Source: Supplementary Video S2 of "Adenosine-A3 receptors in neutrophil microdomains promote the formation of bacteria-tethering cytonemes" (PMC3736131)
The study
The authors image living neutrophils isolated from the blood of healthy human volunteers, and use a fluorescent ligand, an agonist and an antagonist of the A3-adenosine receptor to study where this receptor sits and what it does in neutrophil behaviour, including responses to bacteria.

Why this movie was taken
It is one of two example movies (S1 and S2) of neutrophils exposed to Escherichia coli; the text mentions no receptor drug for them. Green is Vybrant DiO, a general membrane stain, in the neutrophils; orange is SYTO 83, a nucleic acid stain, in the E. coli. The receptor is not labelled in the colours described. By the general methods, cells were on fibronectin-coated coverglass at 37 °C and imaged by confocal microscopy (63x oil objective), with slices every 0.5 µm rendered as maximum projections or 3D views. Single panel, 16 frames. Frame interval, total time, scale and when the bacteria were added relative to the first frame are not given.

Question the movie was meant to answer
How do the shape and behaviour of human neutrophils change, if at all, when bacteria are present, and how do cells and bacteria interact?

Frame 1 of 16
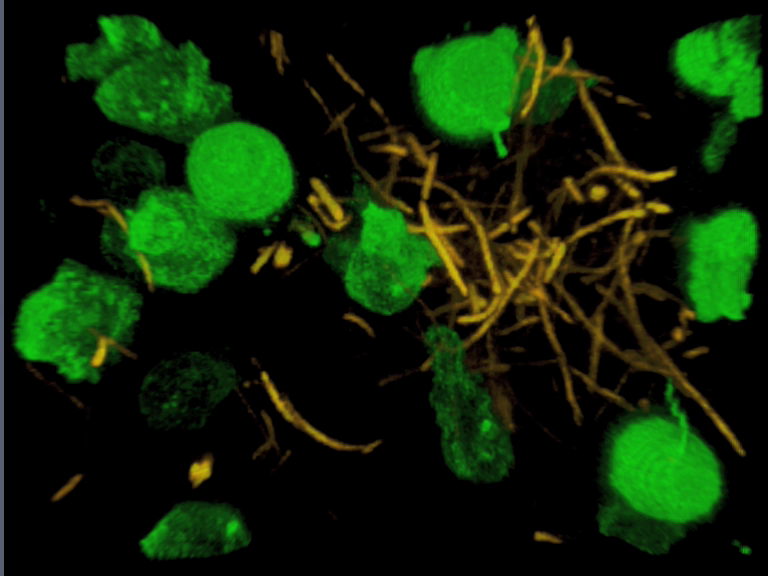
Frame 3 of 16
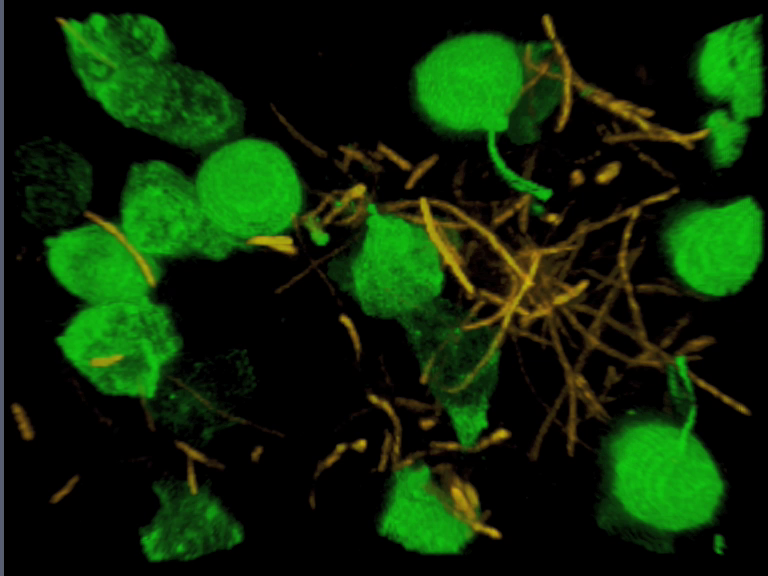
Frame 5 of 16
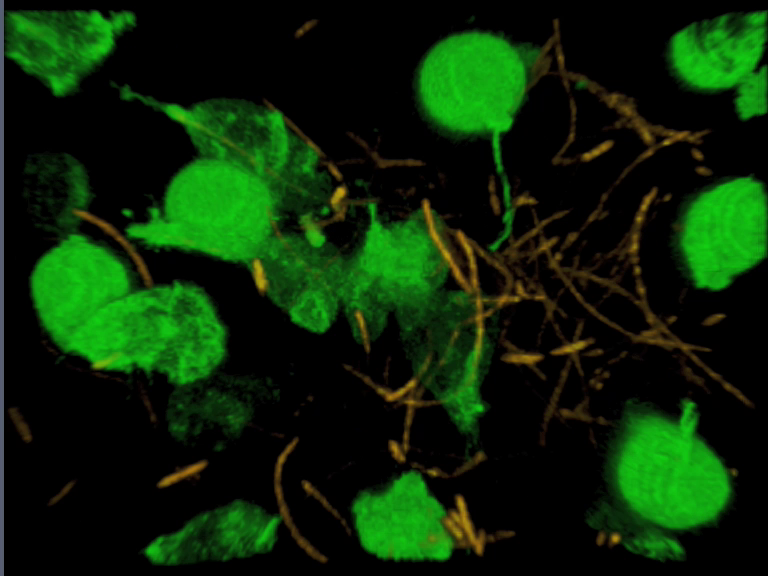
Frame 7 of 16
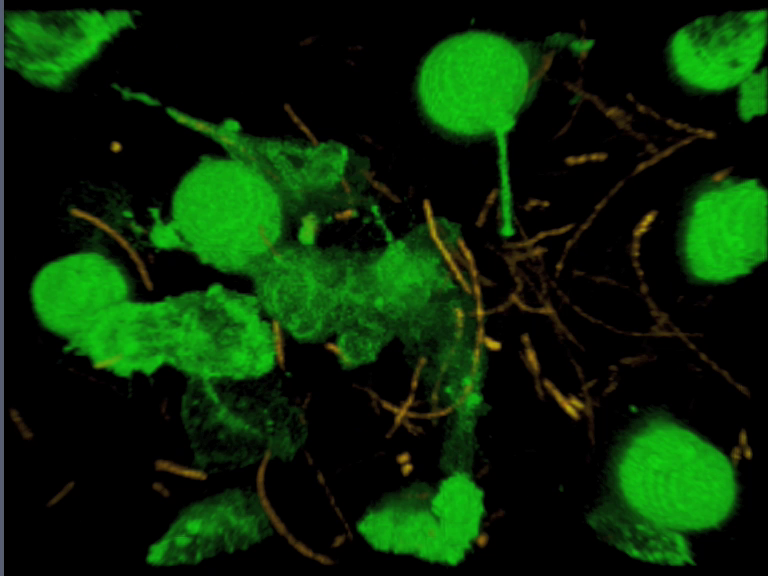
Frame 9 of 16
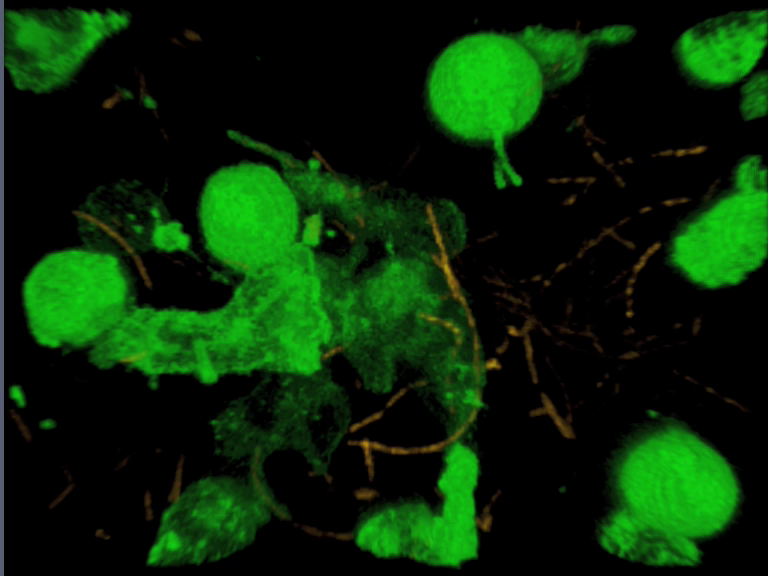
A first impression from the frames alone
A stationary round neutrophil extends, bends and fully reabsorbs a thin process that reaches the bacteria. Seen: a stub in frame 1 lengthens to about one cell diameter by frame 4, with smaller gains at each step. It stays near that length through frame 7, hooks in frame 6, straightens in frame 7, shortens from frame 8 and is a knob by frame 13. The cell body hardly moves, so this is not a trailing retraction fibre. The tip reaches the filaments at frames 5-7, but no visible bacterium comes back. Established: long tubular neutrophil extensions (cytonemes) have been described, with debate over whether actin or membrane delivery extends them. Inference: slowing growth, a plateau and then retraction fit a limited membrane supply or rising tension, with the process acting as a reversible probe.

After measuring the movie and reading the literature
Neutrophil's thin arm extends and withdraws apparently empty
A nearly stationary human neutrophil near bacteria pushes out a thin flexible arm and pulls it back completely with no visible catch; its authors already describe such arms and their retraction, but do not discuss the empty returns.

What cannot be tested comes first: there are no z-stacks, time base, bacteria-free movie, or actin, membrane or tension readout. Cause and function stay open. The one test of aim I could run came out at chance for the cell in question.

A round neutrophil at the top of the field, almost stationary, grows a thin arm from a stub to about 1.3 cell diameters, bends it and withdraws it. Length is 31, 81, 106, 118, 133, 134, 110, 80, 53, 53, 46 and 20 pixels in frames 1 to 12, with a knob at 13. Growth slows unevenly, and shortening has begun by frame 7. The body moves about 15% of a diameter, mostly later, so this is not a trailing fibre. The observation is confirmed for this cell. A lower-right cell's arm, already present at frame 1, lengthens and collapses by frame 6. In Video S1 one arm makes a full cycle far from any bacterium. That is three apparently empty retractions among the four arms followed.

Contact is doubtful. The upper tip is as far from orange signal as random points are (mean percentile 0.49). The lower-right tip is somewhat closer than chance, in four frames. An empty return is likely, not proven: bacterial signal fades heavily, and at the lowest threshold faint orange lies 11 pixels from the tip in frame 8. Dotted orange chains and forked tips probably reflect moving objects sampled slice by slice, an inference.

The behaviour is mostly the paper's own result. The legend says cells on the right of this movie extend tethers towards the bacteria, and Figure 4 shows extension, capture and retraction. The authors call them cytonemes, with F-actin shown in a model line. They do not discuss empty returns. Macrophages facing E. coli are already known to extend and retract exploratory filopodia, as are islet macrophages. What is left as new is a few length curves.

The proposed limit by membrane supply or tension is unsupported: five projected growth points fit actin turnover or tilt as well, and in S1 growth stops abruptly.

One lead remains. In S1, one cell's loaded and empty arms both shorten sharply in the same interval, 133 to 72 and 111 to 66 pixels. But they did not appear together, and the loaded stub outlasts the empty one. It is one cell, one earlier measurement failed to show it, and the authors already proposed a common motor from Video S3.

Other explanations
1. Tilt alone at constant length (about 0.05): shaft and tip stay visible down to a knob, and S1 repeats it in another render. Tilt may still distort the growth curve; untestable without stacks.
2. Capture of a bacterium too dim to see (about 0.25): it is the paper's main story; SYTO fades strongly, and faint orange lies 11 px from the tip in frame 8 at the lowest threshold. Against: nothing within 23 px in frames 9-12 at that threshold, and in S1 a carried bacterium stays visible near a retracting tip, 3-17 px away.
3. Contact then slip or breakage (about 0.25, overlapping the main account): tip 5-11 px from orange in frames 5-7, straight at frame 7. Not separable from chance closeness.
4. Trailing retraction fibre (below 0.05): grows from a stub while the body is almost still.
5. Tube pulled out by a motile bacterium (about 0.1): upper tip-to-orange distances 10, 1, 3, 10 px in frames 1-4, not constant; the lower-right tip stays at 2-5 px in frames 1-4, which this rival or directed growth would also give.
6. Membrane tension as length limit: cannot tell, nothing measures it.
7. Forked tips as true branches (about 0.15): one waving process sampled at successive slices is likelier.

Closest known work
Nearest: PMC3736131, the source paper (opened), same movie and structure; it stresses capture and does not discuss empty return.
PMC3791455 (opened in passages): macrophages facing E. coli extend and retract exploratory filopodia lasting seconds to 2 minutes; filopodia with a bacterial contact stay extended several-fold longer. Same behaviour, including retraction without contact; differs in cell (J774 macrophage) and surface-bound bacteria.
PMC5938291 (opened in passages): mouse islet macrophages extend long filopodia and rapidly retract them; other cell and tissue.
PMC7014225 (opened in passages): review of neutrophil cytonemes as flexible dynamic extensions, also induced by actin-disrupting drugs; no single-process length curve in the passages read.
PMC2682576, PMC11668490 (abstract openings only): actin support and bundle dynamics in filopodia.
Left as new: only the length curves and the empty returns in 3 processes, a small addition to a reported behaviour.

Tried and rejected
Upper-cell length at thresholds 60 and 80 and in a check broke at dim gaps or forks; replaced by threshold 40. A check gave no output and was replaced by a check. The S1 left process failed twice: a check lost it at several time points, and a check gave 163 to 158 px at points 7-8 with a wide angular mask that I believe picked up the neighbouring cell, before stopping with an error. A check, with outlines checked in the picture, gave 133 to 72 px; it still cuts the forked tip short at points 1 and 3 and finds no process at point 11. Tip targeting was tested: chance for the upper cell, mildly closer than chance for the lower-right cell. Forked tips and orange 'filaments' as biology were set aside as probable slice-timing effects.

